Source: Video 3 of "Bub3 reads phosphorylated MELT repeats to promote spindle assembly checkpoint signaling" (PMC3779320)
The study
The authors use budding yeast (Saccharomyces cerevisiae) proteins and cells to study how the spindle checkpoint proteins Bub1 and Bub3 interact with the kinetochore protein Spc105/Knl1, combining binding assays, a crystal structure and live imaging of cells with wild-type or mutant Bub3.

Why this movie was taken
It is the wild-type Bub3 case. The cells lack the endogenous BUB3 gene and carry wild-type Bub3 fused to three copies of mCherry; they also express Bub1-GFP. They are unsynchronised, with no checkpoint-activating drug described for this imaging, and grow in a microfluidic chamber at 30°C under a wide-field microscope (60x oil objective). Two panels show the same field: left, Bub1-GFP; right, Bub3-mCherry, both in greyscale. Cell outlines are also visible, perhaps from an overlaid transmitted-light image (not stated). There is no separate kinetochore marker. The printed clock runs from 0 to 180 min over 37 frames, so about 5 min apart. No scale bar.

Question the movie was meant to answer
How are Bub1 and Bub3 distributed within cells as they grow and bud, does this change over time, and how do the two proteins compare?

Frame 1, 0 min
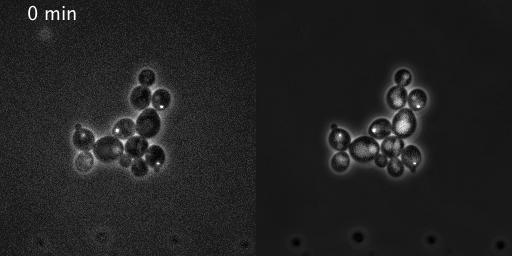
Budding yeast clusters the kinetochores of its 16 chromosomes near the spindle poles, so a protein recruited to them appears as one or two dots per cell. In other work, Mps1 kinase phosphorylates MELT repeats on Spc105/Knl1; Bub3 binds the phosphorylated repeats and Bub1 binds Bub3 through its GLEBS motif, supporting checkpoint signalling and chromosome biorientation (PMC8184001, PMC3791468). Bub3-mCherry is the only Bub3 in these cells, so the movie asks when wild-type Bub3 and Bub1 gather and disperse in unperturbed cycles.

The colony is unsynchronised, and four cells hold a compact Bub1 focus with a Bub3 focus at the matching position, consistent with recruitment as a complex. Two of these cells carry a small bud, which suggests S phase or early mitosis; in one, the focus lies close to the bud neck, where the kinetochore cluster is often found before anaphase. The other cells, including the largest, lack a clear focus. Bub3 also shows rounded diffuse signal, probably partly a nuclear pool; in large cells a second, larger disc is probably the vacuole, where mCherry can persist. Diffuse Bub1 is weak in most cells, but the lower-left cell has a patchy signal in the Bub1 channel that Bub3 does not match, probably autofluorescence rather than Bub1. Without a kinetochore marker, kinetochore identity is inferred, and the overlaid cell outlines make diffuse levels hard to judge.

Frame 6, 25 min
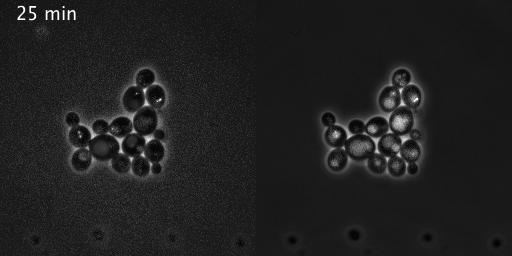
Bub1 and Bub3 load and leave together, at times that differ from cell to cell. In the unbudded central cell, the matching foci briefly become a short bar or pair at 5 min, weaken at 10 min as a bud emerges, and leave only faint Bub1 patches in a rounded Bub3 pool while the bud grows. In the cell whose focus lay at the bud neck, both signals dim at 5 min, return beside the neck at 10-15 min, then weaken at 20 min and are indistinct at 25 min. In other work, centromere replication detaches kinetochores for only 1–2 min (PMC2577889), so foci lasting longer probably mark attachments that are not yet mature; loss after biorientation and MELT dephosphorylation would fit, but attachment is not seen here.

The unbudded cell at the top right keeps both foci throughout, elongated at 25 min, perhaps because kinetochores are spreading or separating. The left budded cell's focus comes and goes in both channels, probably through drifting out of focus, so single-frame losses are not release. Bub3 keeps rounded diffuse pools, probably partly nuclear, after its focus is lost, whereas Bub1 is mostly visible only as foci.

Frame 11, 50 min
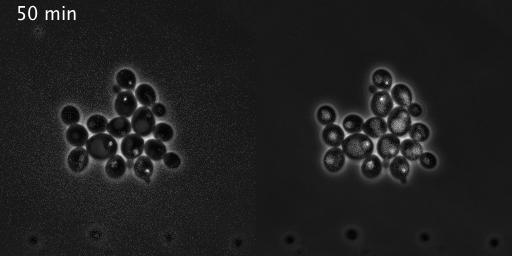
A new set of cells loads Bub1 and Bub3 together around bud emergence, while cells further along divide their nuclei without distinct foci. The upper unbudded cell and its neighbour gain matching foci between 30 and 40 min, and a small bud appears between them by 45 min. The central-right cell's focus brightens at 35-45 min, then weakens. The lowest cell loads at 45 min beside its emerging bud, and even the largest cell, previously without a focus, now has one. The top-right cell's foci dim as it buds from about 30 min, consistent with release once kinetochores attach. The lower-right budded cell shows matching foci again at 30 and 40 min, so its loss at 25 min was not final.

The central cell, without distinct foci since about 10 min, stretches its Bub3 pool toward the bud neck at 35 min, and its bud holds a pool by 40 min. The left budded cell follows: its pool reaches the neck at 40 min, and by 50 min mother and daughter each hold one. Pools that divide this way strengthen the nuclear reading and suggest anaphase, when in other work only about 5% of wild-type cells keep Bub3 at kinetochores (PMC8184001). Five-minute sampling could miss brief or out-of-focus recruitment.

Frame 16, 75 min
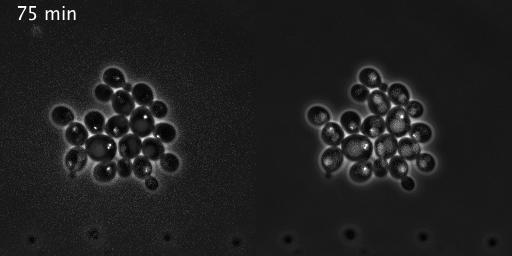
Mother cells re-enter the loading phase after dividing, so Bub1 and Bub3 recruitment appears to recur with each cycle. The left cell that divided by 50 min regains matching foci by 75 min, while its smaller partner, probably the daughter, still shows only a rounded Bub3 pool. That fits the longer G1 of small daughters known from other work (PMC2756959). By 75 min several other cells, including the large central-right one, also carry matching foci, and the largest cell's focus brightens into a close pair.

The cell to the left of the lowest one loads most strongly: two matching spots appear at 55 min and a bright focus persists through 75 min before it shows a bud I can assign. The topmost cell's foci peak as a short bar at 60 min, then fade as its bud probably enlarges. The lowest cell keeps a focus for about 30 min while its bud grows, perhaps because attachments take longer to mature. The top-right cell, which dimmed earlier, acquires a Bub3 pool in its bud around 60–65 min without distinct foci, and the lower-right pair has one in its bud by 60 min. This again suggests nuclear division after the complex has left kinetochores.

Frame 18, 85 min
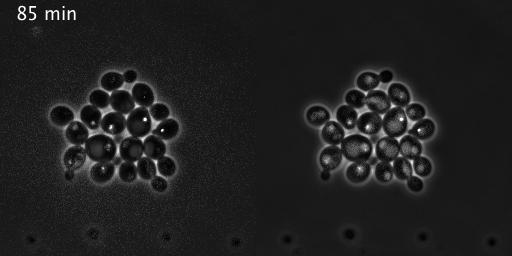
Bub1 and Bub3 leave their foci in some cells while others, just starting to bud, are still loading them, so the on-off cycle follows each cell's own stage. The right-edge cell has matching foci that strengthen by 80 min and stay bright at 85 min, when a pointed bud appears on the side nearest the focus. The central cell's focus also brightens, and the large central-right cell keeps its own.

Unloading is seen in the largest cell, whose close pair fades to a faint patch by 85 min as Bub3 loses its bright focus. The lowest budded cell finally loses its distinct foci after about 35 min, while a Bub3 pool remains in the mother. The topmost cell also lacks clear foci, and its growing bud is now plain. Probably, kinetochores in these cells have attached and phosphatase is removing the MELT phosphates, though focal drift could account for some dimming.

The central-right cell, whose focus faded around 50 min, now divides its nucleus: its Bub3 pool stretches into the neck at 75 min, and by 85 min its bud, below it in the bottom row, holds a rounded pool without a bright Bub1 focus. The upper-right cell's small Bub1 focus at 80 min is weaker by 85 min, too brief to time loading or release.

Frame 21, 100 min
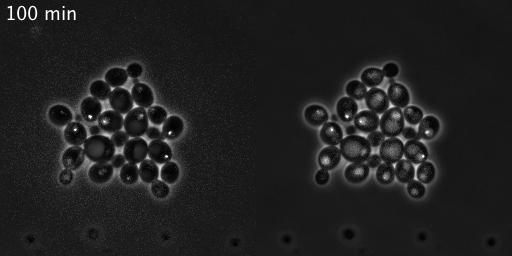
Bub1 and Bub3 follow each cell's own cycle: neighbours load and release the pair within minutes of each other. The right-hand cell below the budding right-edge cell lacks a clear focus at 85 min, gains matching foci by 90–95 min, and keeps bright ones at 100 min without a bud I can assign to it. The left mother, whose returned foci had been weak or patchy since 75 min, forms a bright compact pair of signals at 100 min. The right-edge cell's focus brightens at 90–95 min while its bud enlarges, then Bub3 becomes less compact.

The large central-right cell releases both: its bright foci weaken between 95 and 100 min, leaving a rounded Bub3 pool, as expected if complexes leave kinetochores but Bub3 stays nuclear. The upper-right cell's foci persist through 90 min, extending the earlier, uncertain sighting, then are lost by 95 min as a tiny bud apparently emerges.

Two other cells divide their nuclei. The upper cell's Bub3 pool, stretched toward its bud at 85 min, is present on both sides by 90 min. The lowest bud acquires Bub3 beside the neck at 90 min and a rounded pool by 95 min. Neither shows a bright Bub1 focus.

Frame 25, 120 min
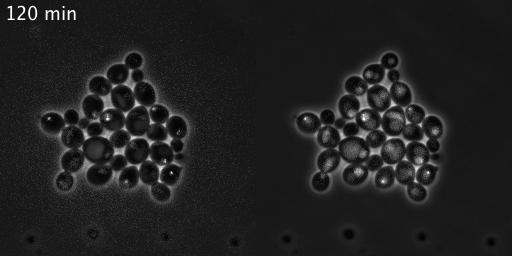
Bub1 and Bub3 keep cycling together, with loading around bud emergence and no distinct foci by the time the nucleus divides. The bottom-row cell left of centre, born from the central-right cell, gains matching foci at 105–110 min; they brighten by 115 min as its tip begins to bud, then weaken. Its lower-right neighbour forms a pointed bud by 115 min, but has clear matching foci only at 120 min, so loading need not precede visible budding. The left-edge cell, the left mother's smaller partner, gains a compact pair of signals at 105 min, about 30 min after its mother's foci first returned.

Release is visible too. The upper-left cell's focus briefly becomes a bar or pair at 105 min, then fades, probably as attachments mature. The right-hand cell that loaded at 90–95 min now gains an assignable small bud, and its foci dim by 120 min without disappearing. The central cell retains its foci.

The topmost bud acquires a rounded Bub3 pool at 110–115 min, and the lower-left mother's pool stretches into its bud neck by 120 min. The large central-right cell's pool also lengthens into a band at 120 min, about 20 min after its foci faded. None has a bright Bub1 focus, again suggesting nuclear division after kinetochore release.

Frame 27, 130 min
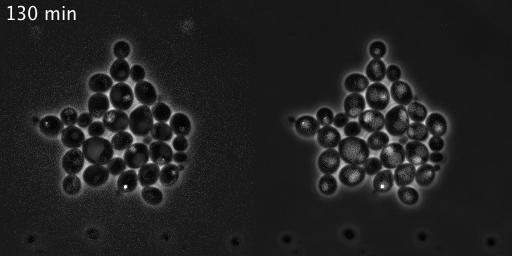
Bub1 and Bub3 load strongly in one early-budding cell as other cells complete nuclear division. The bottom-row cell left of centre, whose foci weakened by 120 min, regains brighter matching foci, the brightest in the colony at 130 min, while its bud is still tiny. That earlier dimming was therefore probably focal drift or fluctuation rather than final release. One bright spot fits tightly clustered kinetochores carrying many Bub1–Bub3 complexes.

In the lower-left pair, the Bub3 pool stretched through the neck at 120 min resolves by 125 min into separate rounded pools in mother and bud, without a bright Bub1 focus. In the large central-right cell the band of Bub3 curves toward the neighbouring bud at 125 min, and by 130 min that bud holds its own pool while the larger, probably vacuolar disc stays behind. The left mother's bud also gains a pool by 130 min. All three support anaphase after kinetochore release.

The lower-right cell's foci dim from 125 min as its bud becomes distinct, and the central cell's compact foci give way to a diffuse Bub3 patch; attachment and MELT dephosphorylation could explain both. The upper-central cell gains matching foci by 130 min, and the central-right cell, which loaded at 35–45 min and divided around 80 min, shows a modest focus within a rounded Bub1 patch, consistent with its next cycle.

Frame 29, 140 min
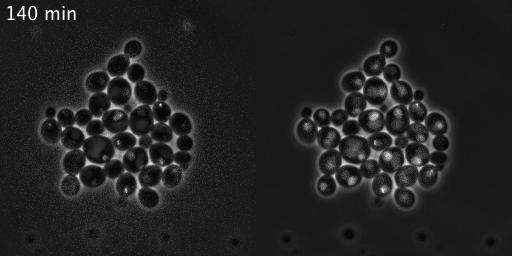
Bub1 and Bub3 begin to leave the strongly loaded bottom-row cell as its bud grows, while other cells start loading. In that cell the single bright focus stretches into a short bar in both channels at 135 min, and by 140 min both signals are weaker and lie close to the bud neck. Sister kinetochores may be spreading along a forming spindle as attachments mature and MELT phosphates are removed, but tilt or drift could also change the focus shape.

The left-edge cell completes a clearer sequence: its matching foci dim by 135 min and are indistinct at 140 min as its small bud enlarges. The upper-central cell's foci fade too, too briefly to time release. By 140 min a small central cell and a right-hand cell gain matching foci; the latter's faces a growing bud, probably its own.

The left-hand bottom cell, which carried bright foci at 55–75 min, stretches its Bub3 pool into the neck of its interior bud at 135 min, and by 140 min the bud has Bub3 too, with no bright Bub1 focus, as expected for nuclear division. The lower-right cell's foci brighten again at 135 min, so its earlier dimming was not final release.

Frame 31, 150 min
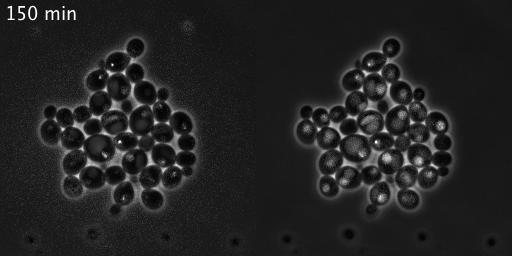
Bub1 and Bub3 load onto a new set of cells near the top of the colony while several cells that loaded earlier let them go. The upper cell has no clear focus at 140 min, shows a faint one at 145 min and a bright matching pair at 150 min. Its left-hand neighbour also gains a weaker focus, and a tiny bud appears between them that could belong to either. The small central cell's faint, elongated foci become compact and bright by 145 min and stay so, without a bud I can assign. This probably reflects more complexes accumulating on clustered kinetochores. The largest cell, which released its close pair by 85 min, gains matching foci again by 150 min, consistent with its next cycle.

Release continues where buds are growing. The right-hand cell whose focus faced its bud loses it after 140 min. In the bottom-row cell both foci weaken further, leaving a broader, probably nuclear, Bub3 pool as its bud enlarges. The lower-right edge cell's foci peak at 145 min beside a small bud, then dim, but a single dimmer frame could be focal drift.

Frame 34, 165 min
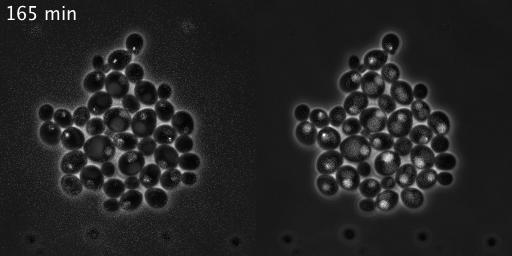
Bub1 and Bub3 begin a new round of loading in several cells, while earlier-loading cells release both as buds grow. The topmost cell gains a Bub1 focus by 155 min, and by 165 min matching foci lie near its pointed tip, probably an emerging bud. If this is the bud that gained a Bub3 pool around 110–115 min, it is loading shortly after its probable mother, the upper cell, which still holds its foci. That would fit a longer daughter G1, but the left-hand pair that divided by 130 min does not follow it: the small daughter shows matching foci at 160 min, when its mother has no bright focus, and the mother only at 165 min.

Loading can be abrupt: that left mother goes from a mostly diffuse Bub3 pool to a bright matching pair within 5 min. The right-hand interior cell, probably the daughter of the large central-right cell's 120–130 min division, also gains matching foci by 165 min.

In the largest cell, the foci fade between 160 and 165 min, leaving a rounded Bub3 pool beside a new small bud, probably its own. The small central cell's compact focus weakens and spreads into a similar pool. Both changes fit complexes leaving attached kinetochores while Bub3 remains nuclear, although focal drift could contribute.

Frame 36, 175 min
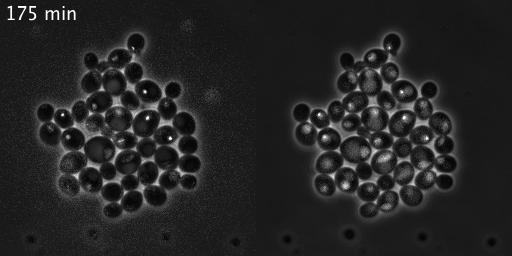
Bub1 and Bub3 start loading in more cells while nuclei enter two large buds. The upper-right cell has only diffuse Bub3 through 170 min and the large central-right cell had shown no more than a faint focus at 160 min; each has a bright matching focus at 175 min. The upper-right cell last lost its foci at about 95 min, and the large central-right cell's nucleus divided at 120–130 min, so both probably mark a next cycle. The right-hand interior cell, probably the latter's daughter, already had foci at 165 min and they become brighter and more compact, as expected if more complexes gather on clustered kinetochores.

On the right edge, the Bub3 pool in two mothers extends toward the adjoining buds at 170 min, and by 175 min both buds contain a pool. Neither pair has a bright Bub1 focus, again fitting nuclear division after kinetochore release. One of these mothers is the right-hand cell that loaded at 90–95 min. The upper cell loses its Bub1 focus by 175 min next to the small bud, probably as attachments mature.

The small central cell's foci return at 170 min and then dim, so its weakening at 165 min was not final release.

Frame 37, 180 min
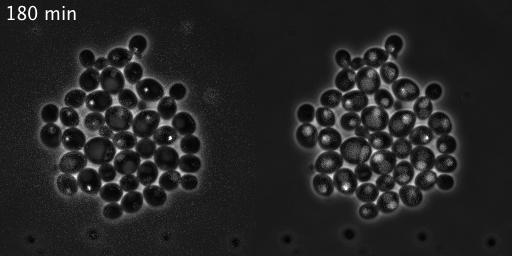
Bub1 and Bub3 gather together in another cell at the end of the movie. The left-hand bottom cell has mainly a broad, bright Bub3 pool at 175 min; by 180 min Bub3 has a compact spot with a bright matching Bub1 focus. This is the mother whose nucleus divided around 135–140 min, so it is reloading about 40 min later, as expected for a new cycle; its daughter has no clear focus yet.

The large central-right cell's bright foci at 175 min give way to a rounded Bub3 pool and little focal Bub1. Five minutes is probably too short for a complete loading phase, so this may be focal drift rather than release. The small left-hand daughter's foci also become indistinct, but neighbouring cells shifted position, which could have moved them out of focus; its mother keeps a smaller pair of signals. The right-hand interior cell keeps a bright pair.

Across the movie, Bub1 and Bub3 appear and disappear together at foci, often around budding, while diffuse Bub3 persists. Without a kinetochore marker, kinetochore binding remains inferred.

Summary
Bub1 and Bub3 gather at foci in repeated rounds that follow each cell's own cycle. At 0 min, four of about a dozen cells hold matching foci, some beside a small bud. Loading recurs around bud emergence, sometimes before a bud is visible: in the upper cells at 30–45 min, the right-edge cell at 80–95 min, the bottom-row cell at 105–130 min and the upper cell at 145–150 min. Foci often become a short bar or pair, then fade as the bud grows. Rounded Bub3 pools, probably nuclear, persist and later stretch through the neck into the bud without bright foci (35–50, 75–90, 120–140 and 170–175 min), which suggests nuclear division. Mothers reload afterwards: the largest cell loads at 50 and again at 150 min, the large central-right cell at 75 and 175 min.

In other work, Mps1 phosphorylates MELT repeats on Spc105/Knl1 and Bub3–Bub1 binds them (PMC3791468); attachment with dephosphorylation is thought to release the complex, and wild-type Bub3 is rarely at kinetochores in anaphase (PMC8184001). That fits this cycle, but the movie shows neither phosphorylation nor attachment. The colony reaches roughly 45 cell bodies, so the tagged cells proliferate.

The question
The movie answers it partly. Bub1 and wild-type Bub3 share small, bright foci that come and go together, mostly around budding and early bud growth (0, 75, 120 and 150 min). I saw no sustained compact focus of one protein clearly without the other; the patchy signal in the lower-left cell's Bub1 channel, unmatched by Bub3 in the first hour, is probably autofluorescence. Away from foci, Bub3 keeps a bright, rounded pool throughout. Bub1 is seen mainly as foci, but a weak rounded patch overlies the Bub3 pool in some cells (the large central-right cell at 110–115 min, the central-right cell at 140–160 min), so Bub1 is probably nuclear too. The larger disc in big cells is probably the vacuole: it stays behind when the smaller pool divides (120–130 min).

Kinetochore identity is inferred here because there is no marker. In the companion Mtw1-GFP movie, compact Bub3 foci overlie Mtw1 dots, while other cells keep Mtw1 dots without a Bub3 focus, as expected for transient kinetochore binding. In the companion movie of the Bub3 mutant, I saw only weak Bub1 patches and no comparably bright foci, which supports Bub1 needing a functional Bub3. Five-minute sampling and focal drift blur exact durations.

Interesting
1. Foci last for different times: about 20–25 min in the upper cell, 35 min in the lowest cell and nearly 60 min in the right-hand cell (90–145 min, faint at 150). Compact foci also disappear well before the nucleus divides, by roughly 15–45 min, so release may follow biorientation rather than anaphase. Confidence is moderate, since some foci vanish and return. Z-stacks every minute with kinetochore and spindle-pole markers would test it.

2. Several foci become a bar or pair before fading (5, 60, 105 and 135 min). Sister kinetochore clusters may separate along a short spindle while still carrying Bub1–Bub3, so bipolarity could precede full release. Confidence is moderate for the shape change and low for the cause. Imaging Bub1 with Spc105 and spindle poles would decide.

3. Mothers do not always reload before their daughters. The left mother's foci return at 75 min, before its partner's at 105 min, and the upper cell at 145–150 min precedes its daughter at 155–165 min. But the left mother's next daughter loads at 160 min and the mother at 165 min; the large central-right cell's daughter at 165 min, before its mother's bright focus at 175 min; and the central-right cell's daughter at 105–110 min, before its mother's modest focus at 125–130 min. Birth size may matter more than mother or daughter identity. Confidence is low, with five inferred pairs and possible missed frames. Lineage tracking with cell size and a Whi5 reporter would test it.

